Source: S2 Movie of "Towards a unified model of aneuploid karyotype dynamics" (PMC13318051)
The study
The authors use diploid budding yeast (Saccharomyces cerevisiae) to measure how often cells gain or lose single chromosomes, how often they return to the normal number, and what this costs in growth. They also film one chromosome during mitosis.

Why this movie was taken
It shows a cell in galactose medium. One of the two copies of chromosome 4 has a galactose-inducible promoter (GAL1p) beside its centromere; galactose switches on transcription that disrupts the centromere and impairs kinetochore assembly. Cells in glucose are the comparison. A tetO array beside this centromere is bound by TetR-GFP, so spots mark that chromosome region; Tub1-mRuby2 (alpha-tubulin) marks the spindle. The panels are unlabelled: judging from the shapes, left is tubulin (white), middle is TetR-GFP (cyan), right is the merge. Cell outlines are not shown. The methods give maximum projections of spinning-disk z-series (0.5 µm steps) taken every 3 min; the file has 5 frames, with no printed clock or scale bar.

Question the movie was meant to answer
Where do the marked chromosome 4 copies go, relative to the spindle, when their centromere has been disrupted?

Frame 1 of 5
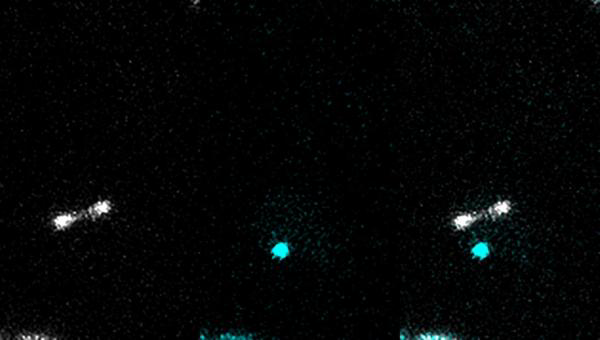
This dividing budding yeast cell has built a short bipolar spindle, but its marked chromosome 4 lies well off it. Yeast divides with the nuclear envelope intact: spindle pole bodies embedded in the envelope nucleate the microtubules, and each small point centromere normally builds a kinetochore that holds about one microtubule. From other work, sister kinetochores attach to opposite poles and are pulled slightly apart near the spindle axis, while cohesin holds the arms together until anaphase. Here galactose-driven transcription through one chromosome 4 centromere should impair kinetochore assembly, so the movie asks whether its sisters can still be captured and separated.

Tub1-mRuby2 is concentrated in two lobes joined by a thinner bridge, as expected when short kinetochore microtubules cluster near each pole and fewer interpolar microtubules span the middle. That suggests metaphase or a pre-anaphase state, though one frame cannot date it. TetR-GFP forms one compact spot to the side of the spindle, about 0.6 spindle lengths from its axis, within a faint haze that is probably unbound TetR-GFP in the nucleus. The sisters are probably still together, without the tension that would part them, although a spot this bright could hide a small separation. The position fits a detached centromere: in other cells with a transcribed centromere, most metaphase foci also lay off the spindle axis (PMC4851351). It does not prove there is no microtubule attachment.

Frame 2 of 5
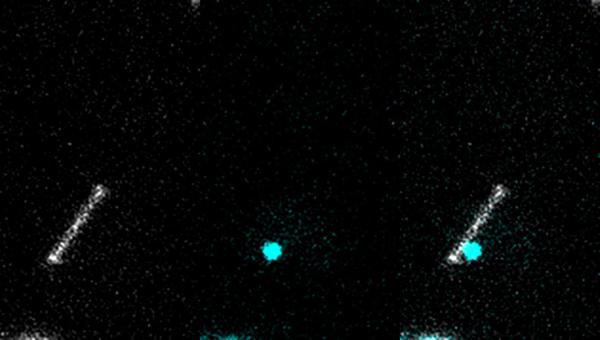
The spindle has begun to elongate, probably entering anaphase, while the marked chromosome 4 sisters have not separated. Over the 3 min interval the spindle grew to roughly 1.6 times its earlier length and swung by about 40°. Its two dense lobes of Tub1-mRuby2 became a thinner, more even bar, as expected if kinetochore microtubules shorten while interpolar microtubules slide apart and lengthen; reduced tilt in the projection could add some apparent length.

TetR-GFP remains one compact spot that barely moved, so the spot now lies beside the spindle near one pole mainly because the spindle turned toward it. That closeness is not evidence of capture, since a projection hides depth. If anaphase has begun, separase should have cleaved cohesin, and unpulled sisters could simply stay neighbours. A centromere that builds little kinetochore may also send little checkpoint signal, which would allow anaphase to proceed.

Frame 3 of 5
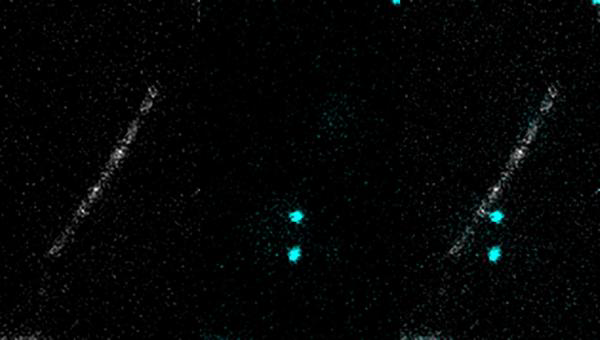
The cell is now well into anaphase, and the marked chromosome 4 sisters have come apart without going to opposite poles. In 3 min the spindle roughly doubled in length, mostly by one pole moving away, and its Tub1-mRuby2 became a long, thin bar, as expected when interpolar microtubules slide apart. The faint nuclear TetR-GFP haze now forms two patches, one toward each end, so the nucleus is probably stretching between the future daughters.

The single spot has become two smaller ones. This fits cohesin cleavage but does not prove it, because in other cells with a transcribed centromere two off-axis foci were common even in metaphase (PMC4851351). The two lie only about a fifth of a spindle length apart, both off the axis and in the half near the pole that barely moved. Normally attached sisters would probably be near opposite poles by now. Weak or absent kinetochore attachment fits, with the sisters drifting or dragged by their arms. The one nearer the midzone could still be captured or carried across, so missegregation is likely but not settled.

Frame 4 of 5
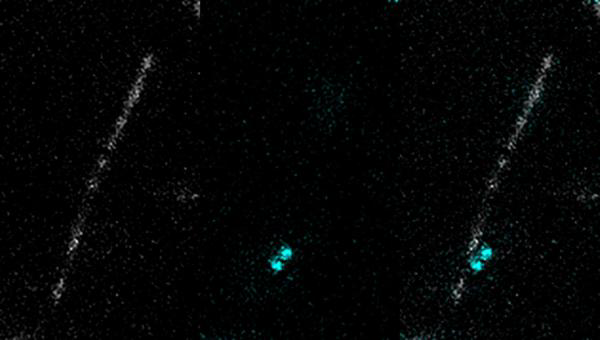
Late anaphase is carrying both marked chromosome 4 sisters toward the same future daughter, making a 2:0 missegregation more likely. The spindle lengthened another 1.3-fold or so with both poles moving outward, a smaller gain than in the previous interval. In other yeast work, anaphase B likewise slows after a fast phase as interpolar microtubules slide and the overlap shrinks.

The two TetR-GFP spots, recently a fifth of a spindle length apart, now nearly touch and lie beside the spindle in the half near one pole; the opposite nuclear lobe shows only haze. Their coming back together argues that the earlier gap was not sustained pulling to opposite poles, and weakens my suggestion that one sister might cross. Each stays roughly as far from its pole as before, so the stretching nucleus probably carries them along as loose or arm-tethered chromatids. Late capture by this one pole would also fit, and projection could exaggerate their closeness.

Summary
In budding yeast, kinetochores tie sister chromosomes to opposite poles, cohesin holds sisters together until anaphase, and sliding interpolar microtubules then elongate the spindle within an intact nucleus. Here galactose should leave one chromosome 4 centromere with little working kinetochore. At 0 min a short bipolar spindle had formed, but the marked chromosome lay as one TetR-GFP spot about 0.6 spindle lengths off its axis. By 3 min the spindle had lengthened about 1.6-fold and turned toward the spot, with sisters still unresolved. By 6 min it had roughly doubled again, and two spots had appeared, so the sisters were no longer held tightly together near the centromere; both lay off axis in the half nearer one pole. By 9 min the spindle was between four and five times its first length, and the spots nearly touched beside it in that same half. By about 12 min Tub1-mRuby2 had disappeared from the middle, leaving two separate pieces, as expected when the spindle disassembles at the end of anaphase. The sisters had moved apart again to about twice their 9 min gap, but both sat in the same nuclear lobe, with only haze at the far end. The spindle machinery thus elongated and came apart normally in outline while this chromosome failed to follow both poles.

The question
The marked sisters stay off the spindle before anaphase, separate a little without going to opposite poles, and end together on one side of the divided spindle. Frame 1 shows the off-axis spot, frame 3 the two sisters in one half, frame 4 both near the spindle in that half, and frame 5 both with one half-spindle after the middle has gone. In the study's glucose example the spot lies on the short spindle, the sisters are more than half a spindle length apart one frame later, and they end near opposite poles. The galactose cell therefore most likely undergoes 2:0 missegregation, giving one daughter an extra chromosome 4 and the other one too few. The answer is partial: the bud neck and cell division are not seen, the near pole is cut off in the last frame, depth is projected away, kinetochores are unlabelled, and one cell per condition cannot show that centromere disruption caused the outcome.

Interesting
The sisters parted by about a fifth of a spindle length, closed to near contact, then parted again, always in one lobe. They may diffuse freely, share a residual arm tether, or have been captured late by one pole; in other cells with a transcribed centromere, a late, slow poleward movement has been filmed (PMC4851351). The fluctuation is clear, its cause is not. Faster three-dimensional imaging with pole and kinetochore markers, plus arm tags or topoisomerase II and condensin mutants, could separate these.

Anaphase proceeded with the chromosome off axis. The checkpoint signal is assembled at unattached kinetochores (PMC6602339), so a disrupted centromere may send too little to delay anaphase, but metaphase onset was not filmed and a delay could have been missed; confidence is low. Metaphase could be timed in glucose and galactose, with and without MAD2, while imaging Bub1 or Mad1.

The sisters stayed in the half whose pole moved least at first, probably the mother. DNA circles without centromeres are retained in mothers (PMC4232608), and chromosomes with a transcribed centromere are rarely found only in the bud (PMC4851351), so this may be mother retention; with one cell and no outlines, this is a guess. A bud-neck marker and counts over many cells would test it.

